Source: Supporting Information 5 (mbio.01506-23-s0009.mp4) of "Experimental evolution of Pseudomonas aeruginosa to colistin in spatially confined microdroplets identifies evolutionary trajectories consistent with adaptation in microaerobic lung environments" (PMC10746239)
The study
The authors evolve the bacterium Pseudomonas aeruginosa PAO1 to the antibiotic colistin, in well-mixed flasks or confined in water-in-oil microdroplets, and compare the mutations that arise.

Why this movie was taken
To compare living cells of different genotypes inside droplets. The opening card lists PAO1 ancestor, EP1-2, EP1-3, wbpL and pmrB; the clips probably follow that order. EP probably means endpoint isolates from droplet-evolved populations; their numbering differs between card and text, so their exact genotypes are unsure (the populations carried mutations in phoQ plus wbpL and fleQ, or plus fliC). wbpL (O antigen synthesis) and pmrB (a two-component sensor) are single mutants built in PAO1. Bright field, 200×, no fluorescent marker. Round outlines are droplets about 46 µm wide, seeded at about 0.5 cells per droplet on average, so many are empty; small specks are bacteria. Grown about 24 h at 37°C without shaking, then imaged in capillary tubes. Scale bar 50 µm; frame interval not given.

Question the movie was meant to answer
How do the bacteria move and how are they distributed within droplets, and does this differ between strains?

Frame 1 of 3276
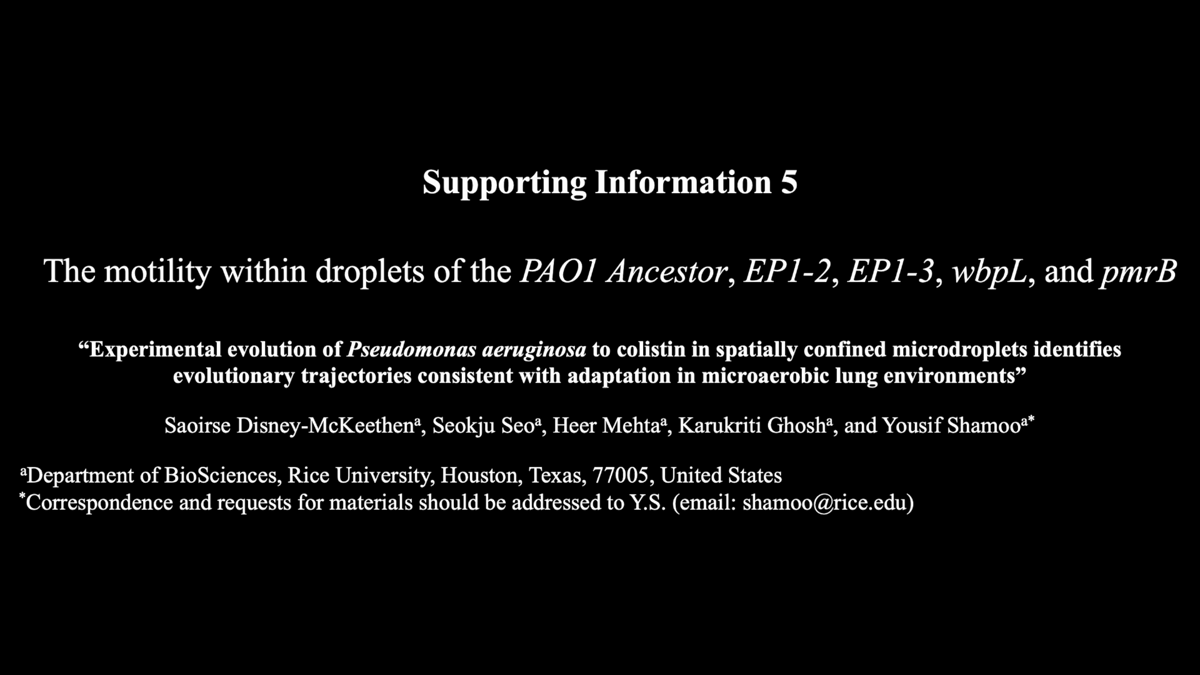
The system is Pseudomonas aeruginosa confined in water-in-oil droplets about 46 µm wide, each a closed pond where the descendants of usually one founder cell have had about 24 h to multiply. PAO1 is a rod a couple of micrometres long that normally swims with a single polar flagellum, built from FliC flagellin under the master regulator FleQ; type IV pili serve movement on surfaces. A swimmer can cross such a droplet in about a second or two, so motile cells should mix through it or gather at its edge, while non-flagellated cells should only jiggle, settle or clump. Dense growth can also use up oxygen, which this aerobic swimmer needs to power its flagellar motor well.

Colistin binds the negatively charged lipid A of the outer membrane. In other work, PmrB and PhoQ mutations raise lipid A modification and weaken that binding, whereas wbpL loss removes O antigen, changing how the cell surface sticks. The comparison therefore asks whether resistance-associated genotypes, some perhaps carrying flagellar mutations, swim and spread differently from the ancestor.

No living cells are visible yet: this title card only names the five strains, so their state and motility remain open.

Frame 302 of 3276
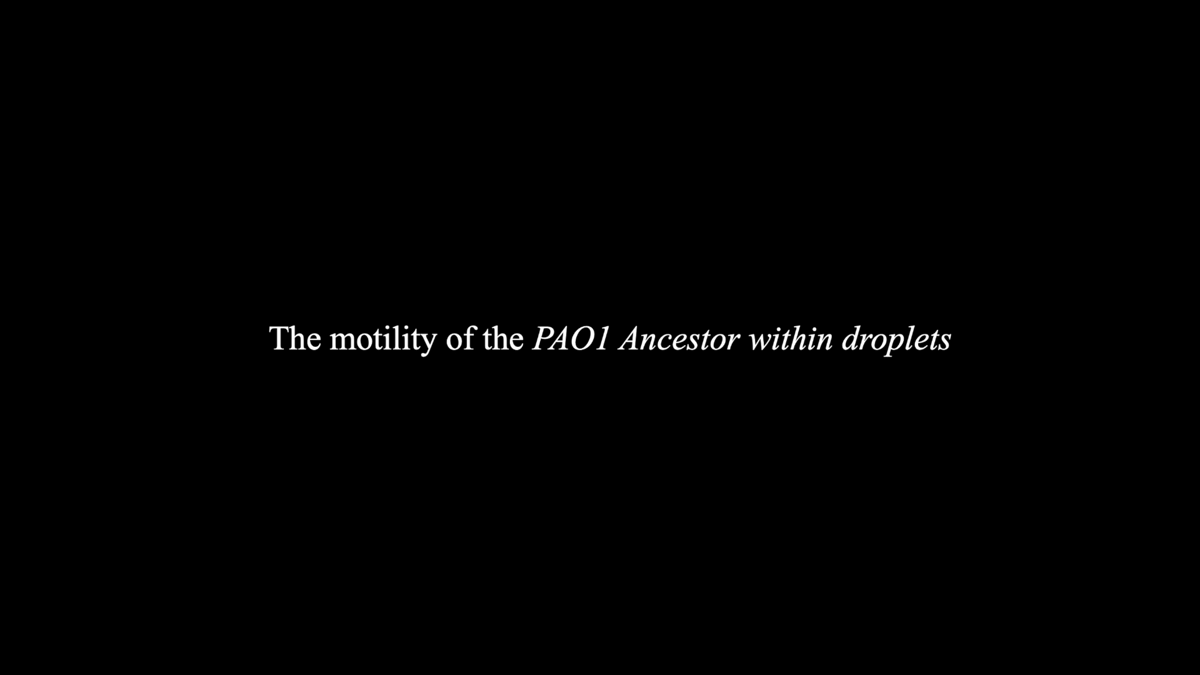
The PAO1 ancestor comes first, as this card announces, so the next clip should set the baseline for every other genotype; no cells are visible yet, and nothing about their behaviour can be read from this interval. The ancestor has not been through colistin selection, so it should carry intact flagellar genes, full O antigen and unmutated PhoQ and PmrB sensors.

If its flagella are built and powered, its cells should change position freely inside their droplets, each moving independently of its neighbours. Jiggling in place would instead suggest Brownian motion, and a whole population shifting together would suggest flow or droplet drift. A still ancestor would not necessarily lack flagella: after about 24 h in a closed droplet, starvation or low oxygen could probably slow the motor, or cells could have attached to one another or to the droplet edge. That matters for judging any mutant that seems less motile.

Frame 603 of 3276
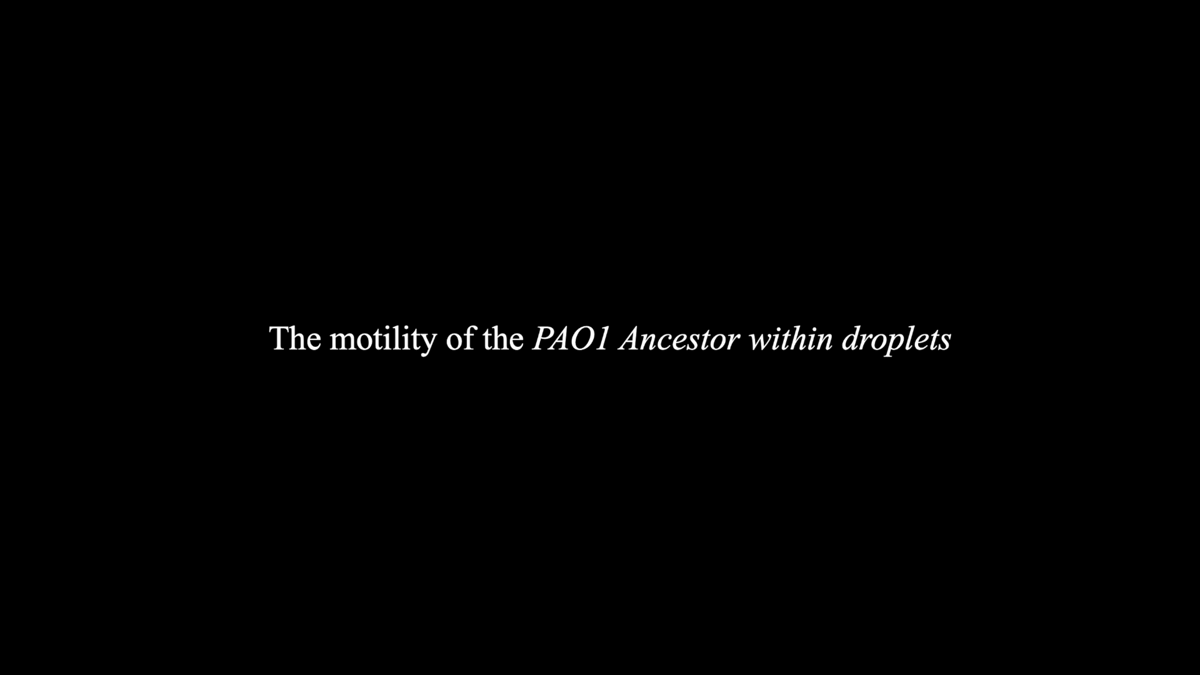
The PAO1 ancestor is still only announced, not shown: the same title card remains and no droplet or cell is in view, so this interval says nothing about whether its cells swim, settle or clump. The unchanged card is a pause in the presentation, not evidence of still bacteria, and the baseline for judging the evolved isolates and the wbpL and pmrB mutants remains open.

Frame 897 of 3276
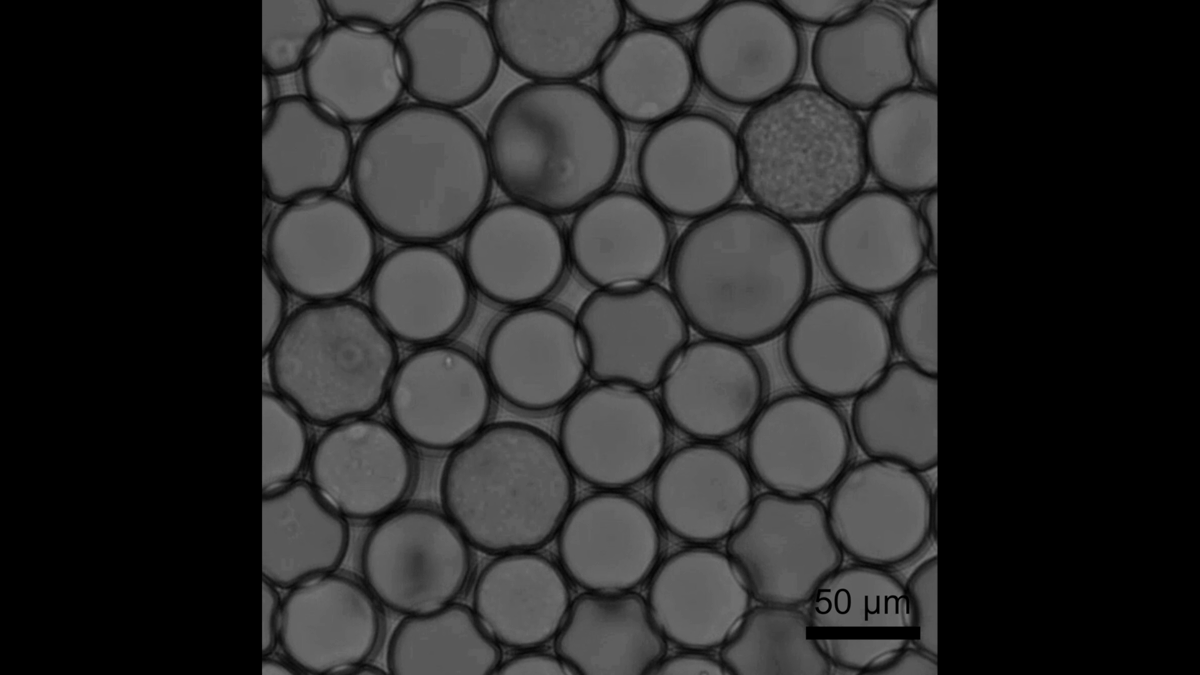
The PAO1 ancestor has multiplied as separate closed populations, and its cells live dispersed and in constant, rapid rearrangement. One droplet is packed with specks across its whole width, three other large ones hold a finer, fainter grain, and a few of average size show sparse faint specks. Most look clear, as expected if many never received a founder. The grainy droplets are mostly larger than average, roughly 57 µm across; nearly double the volume would make catching a founder likelier, though merging of droplets could also explain it, and some large droplets remain clear.

Throughout the clip, the grain of the packed droplet and of the fainter large ones is mostly replaced within about six frames, while the emulsion as a whole creeps only about 3.6 µm over nearly 300 frames. The change therefore belongs to the cells. An even spread with no dense rim or central mass, renewed this quickly, favours free swimmers mixing the liquid over cells that merely jiggle, although crowded, overlapping cells cannot be followed one by one and the frame interval is unknown, so speed stays open. Differences in grain probably reflect cell number or focal depth.

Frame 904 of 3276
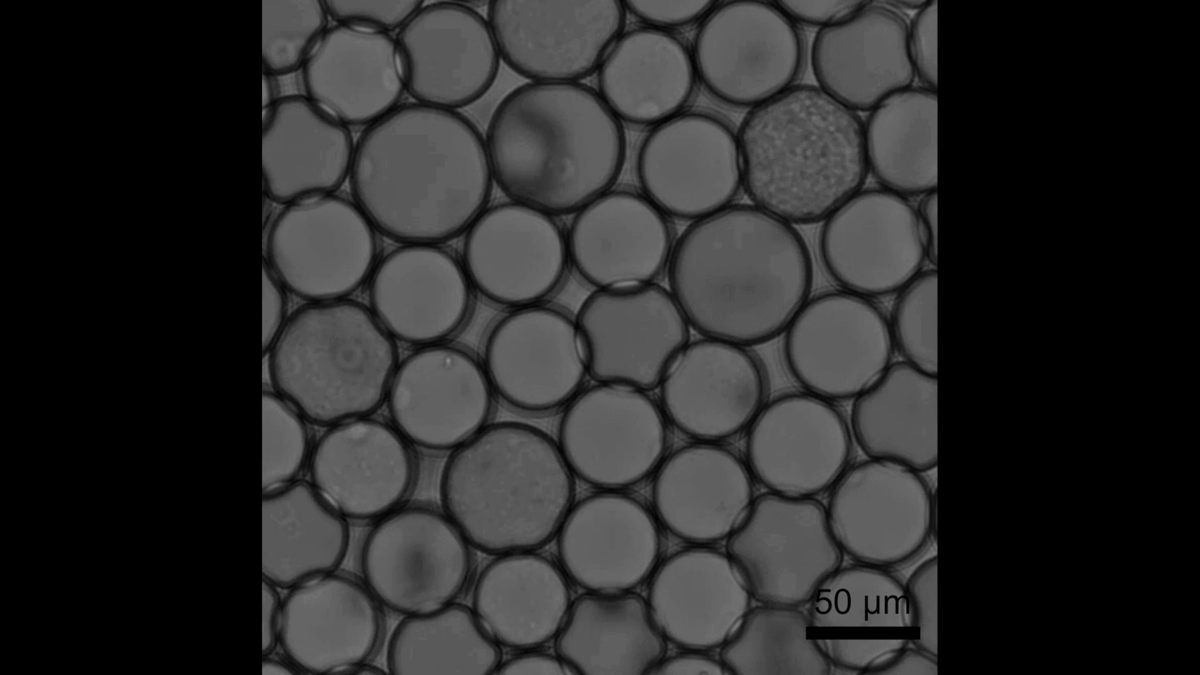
The ancestor's cells are still changing position fast at the end of this clip: over these seven frames the grain of the most crowded droplet reshuffles almost completely, while its outline, its neighbours and the marks in clear droplets stay put. That rules out droplet drift or flow of the whole emulsion and shows the cells are neither locked in a clump nor fixed to the droplet wall. They remain evenly spread, so this is rearrangement without net gathering. The fainter grain in other large droplets turns over too, so the movement is not peculiar to one crowded population.

Powered swimming is the likelier cause if frames are near video rate: over seven frames a flagellated PAO1 cell at tens of micrometres per second would travel several micrometres, whereas Brownian motion would move it only about half a micrometre, less than the width of a speck, and should leave much of the pattern recognisable. The true interval is unknown, however, and overlapping cells at different depths, plus compression, can exaggerate the change. Motility is therefore supported in several populations but not measured.

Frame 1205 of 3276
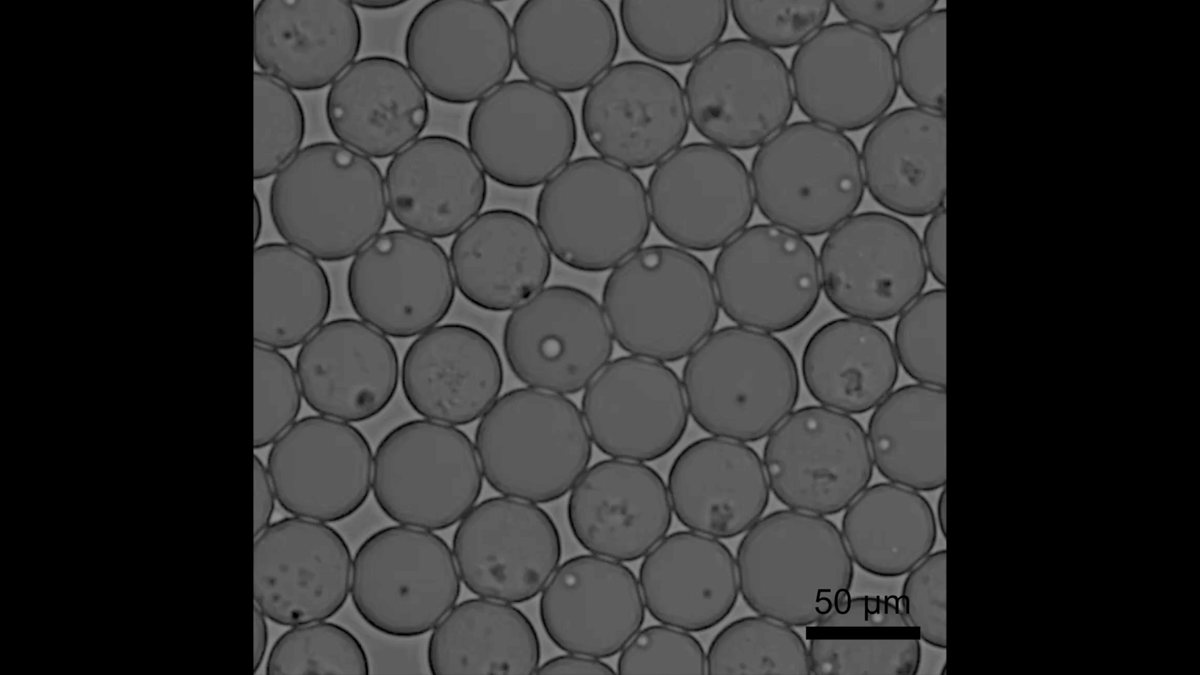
EP1-2 cells, named on the card before this clip, live mostly as clumps where ancestor cells were dispersed: many droplets hold one or a few dark, compact aggregates with scattered specks, and no population forms the ancestor's even, dense grain. This is a new sample, so it shows a difference between strains, not ancestor cells aggregating over time.

Clumping needs cells that stick together, because Brownian motion would disperse non-adhesive cells even without flagella. If EP1-2 carries a wbpL mutation, losing O antigen probably exposes a stickier surface; in other work, FleQ loss stops flagellar assembly and can raise Pel matrix production. Starvation or cell lysis could also contribute. Most of the dark masses lie toward the same side of their droplets, which suggests settling under gravity more than attachment at random points of the edge; one frame of this strain cannot show whether its cells swim. Several otherwise clear droplets hold only a single small dark spot, which need not be a grown population.

Occupied droplets here tend to be slightly smaller than clear ones, possibly because growth consumes solutes and water leaves by osmosis; ancestor droplets showed the opposite.

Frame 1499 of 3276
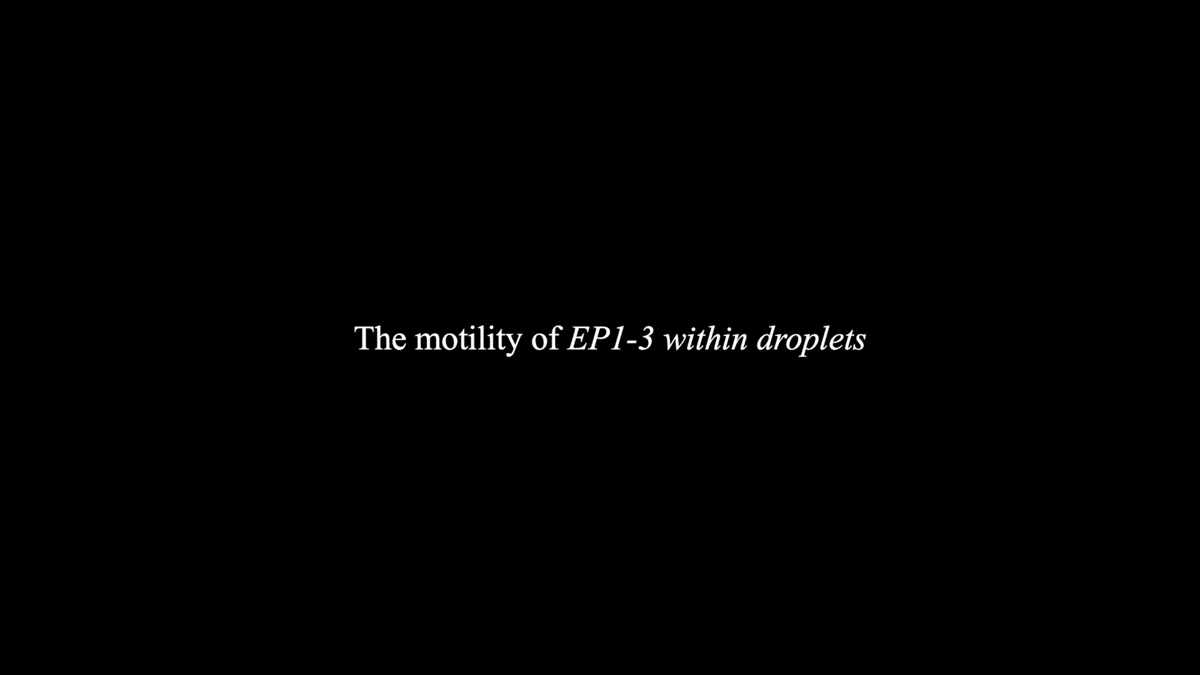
EP1-2 cells stay bound in their clumps through the rest of this clip: the compact aggregates, including pairs within one droplet and a curved cluster beside them, keep nearly the same shapes and mostly move 1 µm or less within their droplets, 2 µm at most, while the whole emulsion creeps about 3.6 µm. There is no visible dispersal, merging or new recruitment, whereas the ancestor's grain was replaced within six or seven frames. Adhesion in EP1-2 therefore outlasts thermal jostling, and no clump is visibly dragged or spun, as vigorously beating flagella on its cells might do.

The looser specks outside the clumps are slow as well. They stay recognisable from one sample to the next and rearrange only gradually, clearest in one droplet left of centre that holds a loose scatter of them. So ancestor-like swimming is not visible among most free EP1-2 cells either. That fits lost or idle flagella together with a stickier surface, but does not separate them, and a few fast cells could be missed.

At near video rate the clip would last about ten seconds, in which a free clump about 5 µm wide would diffuse roughly 2 µm, so stillness alone does not prove attachment. The single dark spots in clear droplets wander further, about 1.5 to 4 µm, as small free particles would.

EP1-3 is now announced, but none of its cells are visible yet.

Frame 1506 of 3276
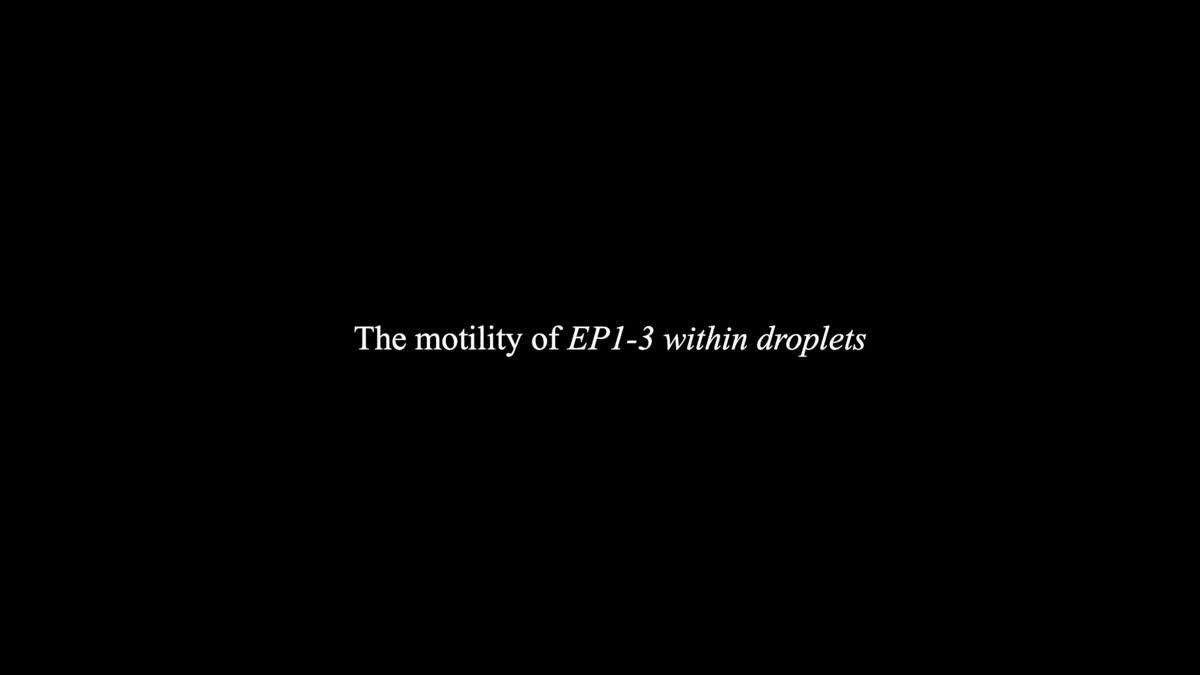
EP1-3 cells are still only announced: the same title card fills this interval and no droplet or bacterium is in view, so nothing is learned yet about whether this isolate swims, settles or clumps.

Its clip matters because EP1-3 is probably a second droplet-evolved isolate, and it may carry a different set of mutations from EP1-2. If its cells lack a flagellum through fliC loss but keep an ancestor-like surface, they should stay separate and only jiggle or settle. If they form compact aggregates like those of EP1-2, a stickier surface shared by the two isolates, perhaps from O antigen loss, would become a better candidate. Those are predictions, since the genotype is unsure, and the wbpL single mutant later should be the more direct test of the surface explanation.

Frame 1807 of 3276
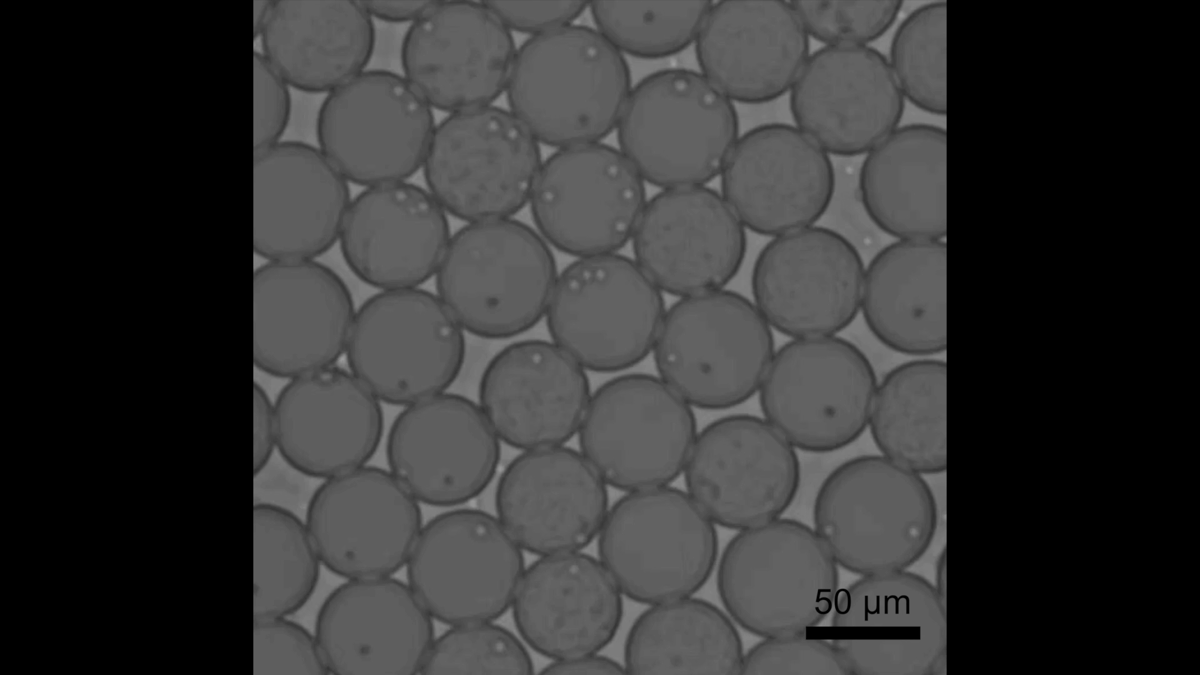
EP1-3 cells have grown mainly as dispersed populations, unlike the compact clumps of EP1-2: roughly a third of the droplets hold grain spread across their width, close to the 39% expected from random seeding at 0.5 cells per droplet. Most of this grain is fine, but a few populations are coarser, with specks large enough to be small aggregates or cells lying at different depths. Strong cell-to-cell adhesion is therefore not shared by both isolates, which probably reflects different surface or matrix properties. Even dispersal does not show that flagella work, since non-flagellated, non-sticky cells would also stay suspended, and one frame cannot separate swimming from jiggling.

Many clear droplets carry one dark spot at much the same off-centre position, which suggests settled material or an optical feature rather than a growing population.

Grainy droplets are again smaller, about 47 versus 51 µm, roughly a fifth less volume, which strengthens the idea that growth uses up solutes and water leaves by osmosis.

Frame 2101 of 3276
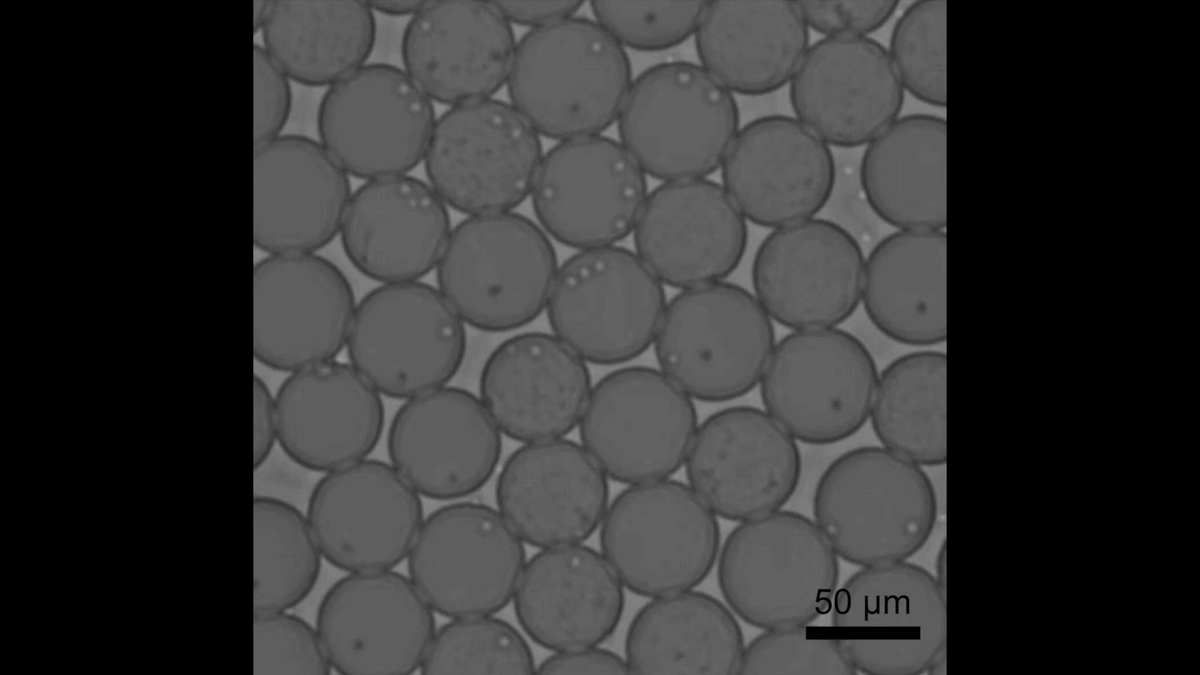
EP1-3 cells stay suspended, with no lasting clump, dense rim or net gathering, but they wander slowly rather than reshuffle. Specks in the coarser populations are still recognisable six frames later and lose their arrangement only over about a hundred frames, and the fine grain also changes gradually. The packed emulsion creeps only about 3 to 4 µm as a whole, which cannot explain this rearrangement within droplets. EP1-2 clumps, by contrast, kept their places.

The specks that can be followed spread as diffusing particles do, with squared displacement growing in proportion to time and reaching about 1 µm after 48 frames. A swimmer would run nearly straight over so short a distance, so most of these cells appear to be jiggling, not swimming; a few fast cells could be missed. The ancestor's grain was mostly replaced within about six frames, a large difference unless the clips have different frame intervals. It is not an effect of faint grain, because EP1-3's is fainter and still persists. Separate, non-sticky, non-swimming cells fit fliC loss with an ancestor-like surface, but idle motors are also possible.

The compact dark spots in clear droplets persist, and most shift by about 2 to 5 µm relative to their own droplet, by different amounts. That favours settled particles, possibly debris or small cell clumps, jostled by Brownian motion, over an optical feature.

